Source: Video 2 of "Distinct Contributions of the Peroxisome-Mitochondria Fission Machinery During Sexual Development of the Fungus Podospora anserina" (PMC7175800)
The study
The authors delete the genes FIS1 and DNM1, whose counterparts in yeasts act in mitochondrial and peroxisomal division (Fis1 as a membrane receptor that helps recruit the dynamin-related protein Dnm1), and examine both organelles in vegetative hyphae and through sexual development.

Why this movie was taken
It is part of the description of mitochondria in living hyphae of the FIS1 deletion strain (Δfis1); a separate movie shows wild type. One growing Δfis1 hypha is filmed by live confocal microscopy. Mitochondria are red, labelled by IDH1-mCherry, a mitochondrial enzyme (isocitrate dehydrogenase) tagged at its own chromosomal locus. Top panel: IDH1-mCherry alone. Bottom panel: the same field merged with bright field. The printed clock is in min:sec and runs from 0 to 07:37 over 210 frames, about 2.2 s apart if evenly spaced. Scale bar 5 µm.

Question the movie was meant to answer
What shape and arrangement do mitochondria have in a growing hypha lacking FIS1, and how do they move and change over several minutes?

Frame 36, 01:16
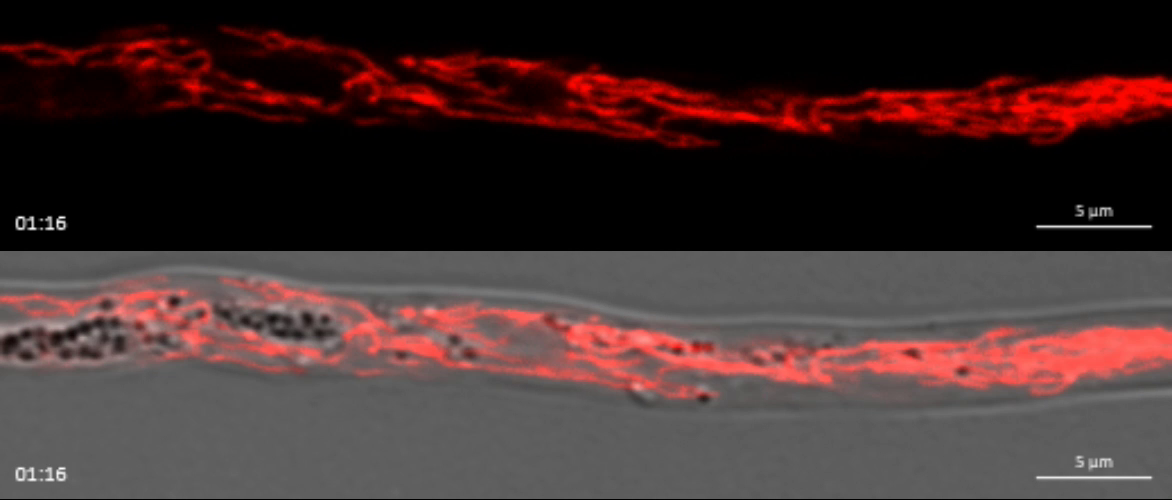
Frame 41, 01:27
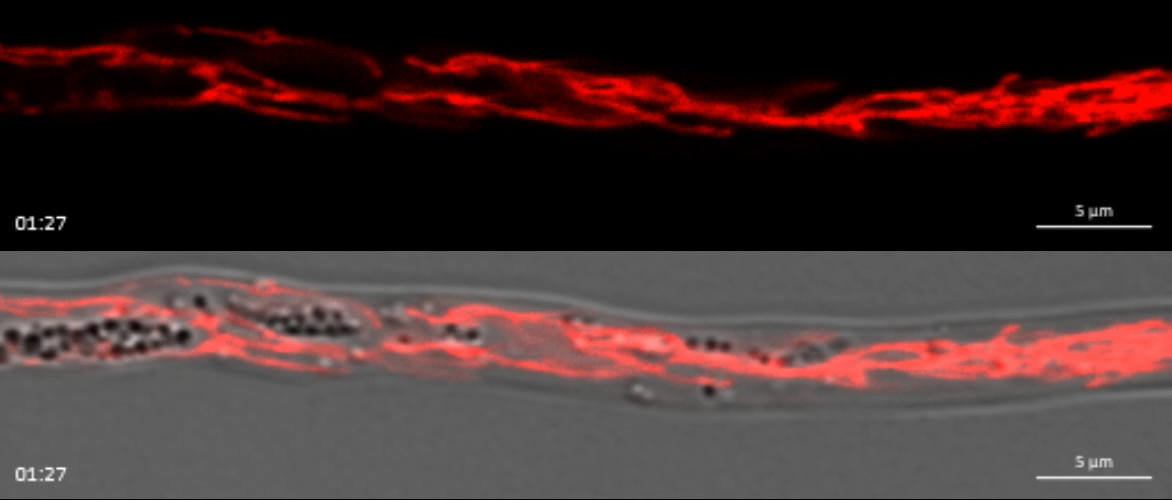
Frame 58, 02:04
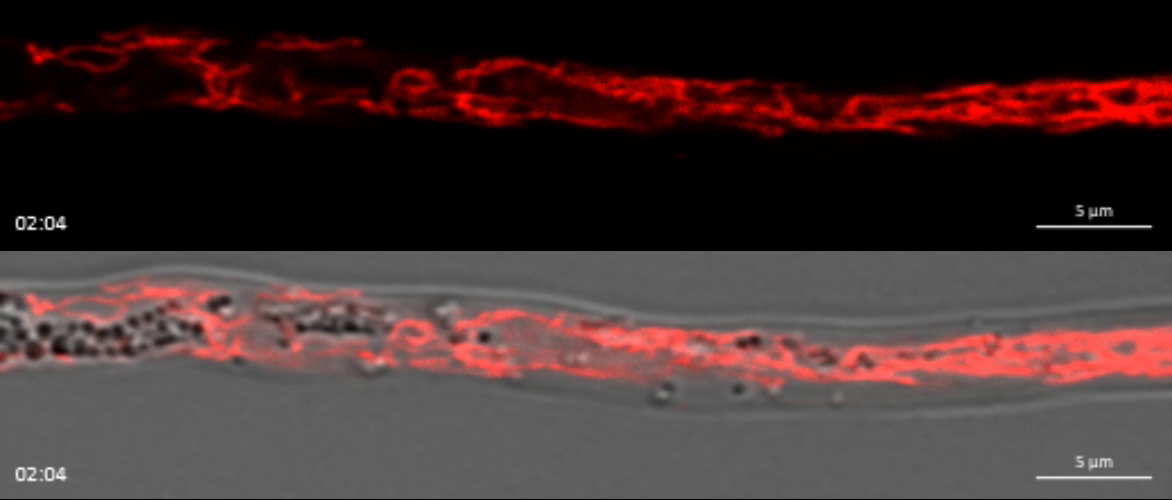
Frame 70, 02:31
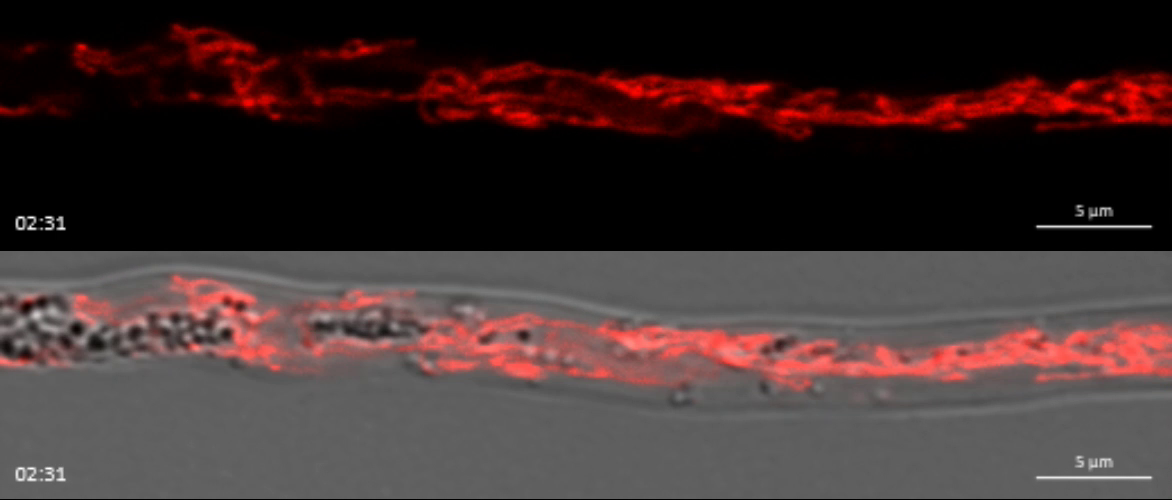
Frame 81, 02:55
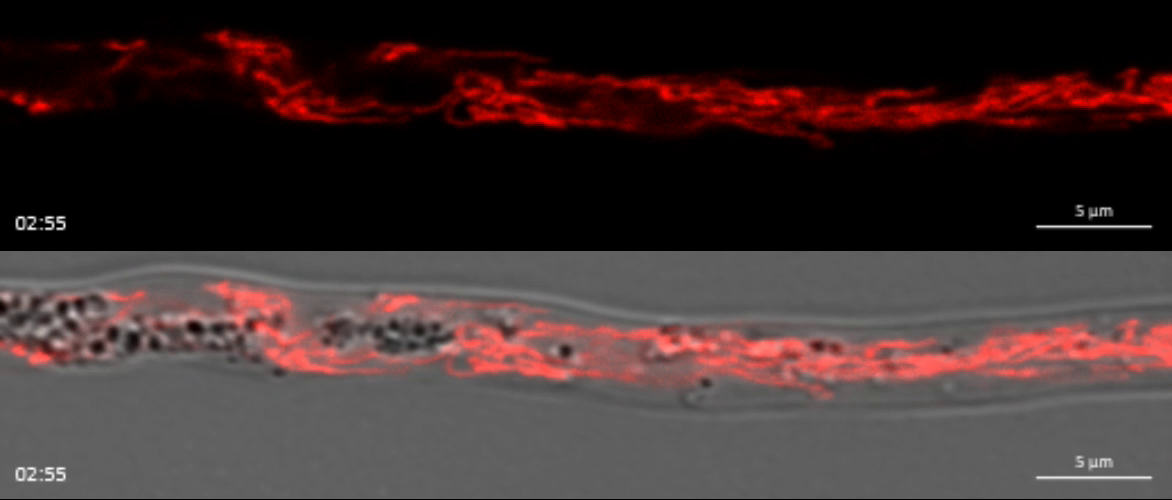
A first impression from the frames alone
Nearly synchronous switch of the network from taut to wavy, then back. Frames: at 01:29 strands are straight throughout the field; by 01:42 they are wavy throughout, while granules and the cage junction slow; they straighten as transport recovers toward 02:31. Inference: a change spanning the field within about 13 s suggests a shared cause, such as a pause in tip growth, a fall in bulk flow or a cell-wide loss of motor pulling. The apex is out of view, so growth cannot be tied to it. The mitochondria may act as a readout of axial tension inside a living hypha.

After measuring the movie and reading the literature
Mitochondrial strands crumple together along a fungal filament
Once, in one growing fungal filament lacking the fission gene FIS1, mitochondrial strands became gradually straighter for about half a minute, then crumpled into waves and loops almost together along 50 µm within a few seconds as their forward drift stalled, and they did not straighten again when the drift returned; the cause is untested.

This is one event in one hypha, not repeated in the other Δfis1 hyphae I could inspect, and its cause is untested.

In this hypha the mitochondria form long joined strands that drift forward at about the speed of the growing tip: the red front advances ~0.066 µm/s while the apex is in view, and the network moves at a similar speed.

The first reader saw the strands switch from taut to wavy across the field at 01:29-01:42. That is real. Measured straightness climbs from 0.66 to 0.79 up to frame 42, then drops to 0.61 by frame 47, the sharpest fall of the movie. In nine of ten 5 µm windows the step falls at frame 44 or 45, in the tenth at 46, and segments change together only around this episode. Enlarged frames show smooth strands bending into waves and loops. Blur, clipping, focus and stage shift do not account for it.

The second half of the claim fails. Straightness stays near 0.64-0.65 through frame 70 and beyond, even when speed returns to 4 px/frame, and outside the event straightness and speed are unrelated. Strand shape is not a general gauge of transport.

Just before the switch, the apical third moves about twice as fast as the rear third; then the network stalls. Granules slow less, and one cluster keeps moving through stalled mitochondria, which argues against a uniform halt of fluid. A sudden loss of forward pull is my preferred inference, below even odds. Evidence against it: strands lose apparent length as they straighten, where stretching should add length (overlap in projection may explain this), and summed motions show no clear end-to-end shortening.

The main rival, nearly as likely, is an active shape change. In Δdnm1, strands flip repeatedly between smooth and beaded within a few frames, and the caption notes simultaneous constrictions there. This Δfis1 hypha later shows beads and swollen spheres. Light stress could trigger either.

Other movies do not repeat it: 0 of 4. Wild type shows no comparable drop, though its mitochondria are short. Falls in straightness in Δfis1 Movies 4 and 5 show no crumpling by eye, at coarser resolution.

The paper uses this movie only to show elongation; Figure 1 and Supplementary Figures 4 and 5 are static. The nearest work I opened describes calcium-dependent constrictions in Aspergillus fission mutants. What remains new is a single hypha-wide bending switch within seconds: a new example of known mitochondrial shape behaviour.

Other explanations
1. Active cell-wide change in mitochondrial shape (calcium, depolarisation, or early constriction/pearling), about 35%. For: Δdnm1 in the same paper switches abruptly and reversibly between smooth and beaded within 2-4 frames (frames 57-92, mean inter-segment r 0.33); this Δfis1 hypha shows beads and swollen spheres at frames 186-206; apparent strand length changes; fission-deficient A. nidulans shows calcium-dependent transient constrictions. Against: strands at 43-46 mainly bend without clear beads; no recovery.
2. Pause of tip growth or bulk flow with passive slackening, about 20%. For: granules slow too. Against: some granules keep moving past stalled mitochondria; other slow spells give no drop in order. Tip out of view.
3. Light stress as the trigger of 1 or 2: not excluded and overlapping. A pearl-necklace phenotype in fission-restricted fibroblasts is attributed to phototoxicity (abstract only).
4. Focus drift, stage jump, bleaching or display artefact, under 5%: checks.
5. Break of one strand near x~370-400 px, where a gap widens at frames 39-43: cannot alone explain 50 µm; out-of-focus motion possible.

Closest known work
Nearest opened: PMC9410301 (passages read): A. nidulans ΔdnmA/ΔfisA show few spontaneous reversible constrictions, widespread after H2O2 and calcium-dependent. Same: fission-deficient fungal mitochondria change shape within minutes. Left as new: one unprovoked, hypha-wide change by bending within seconds, with a stall of the network and no full reversal.
PMC7175800 (opened): same movie; reports elongation, and simultaneous constrictions only in Δdnm1.
PMC10008531 (passages read): mitochondrial curvature and shape fluctuation depend on cytoskeletal networks in Xenopus melanocytes; single organelles, not a cell-wide switch.
Abstracts only: PMC6013701 (rod-like mitochondria shorten during retrograde transport), PMC5472732 (spontaneous inner-compartment constriction in neurons), PMC13627768 (pearling review), PMC11853634 (pearl-necklace by phototoxicity).

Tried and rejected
Focus, blur, clipping, bleaching and stage shift as main cause: rejected. Order as a general readout of transport speed: rejected, r near 0 outside the event. Return to taut by 02:31: rejected. A travelling front: no ordered progression along x at 2.2 s sampling. Same event in WT: not found. Repeat in Δfis1 Movies 4 and 5: order falls were found but no crumpling seen. Strand-length test for stretch: came out opposite to simple stretch, but projection overlap limits it. Fine velocity maps are noisy. Late order swings at frames 185-206 are a different event with beads and spheres, weak inter-segment correlation 0.09.

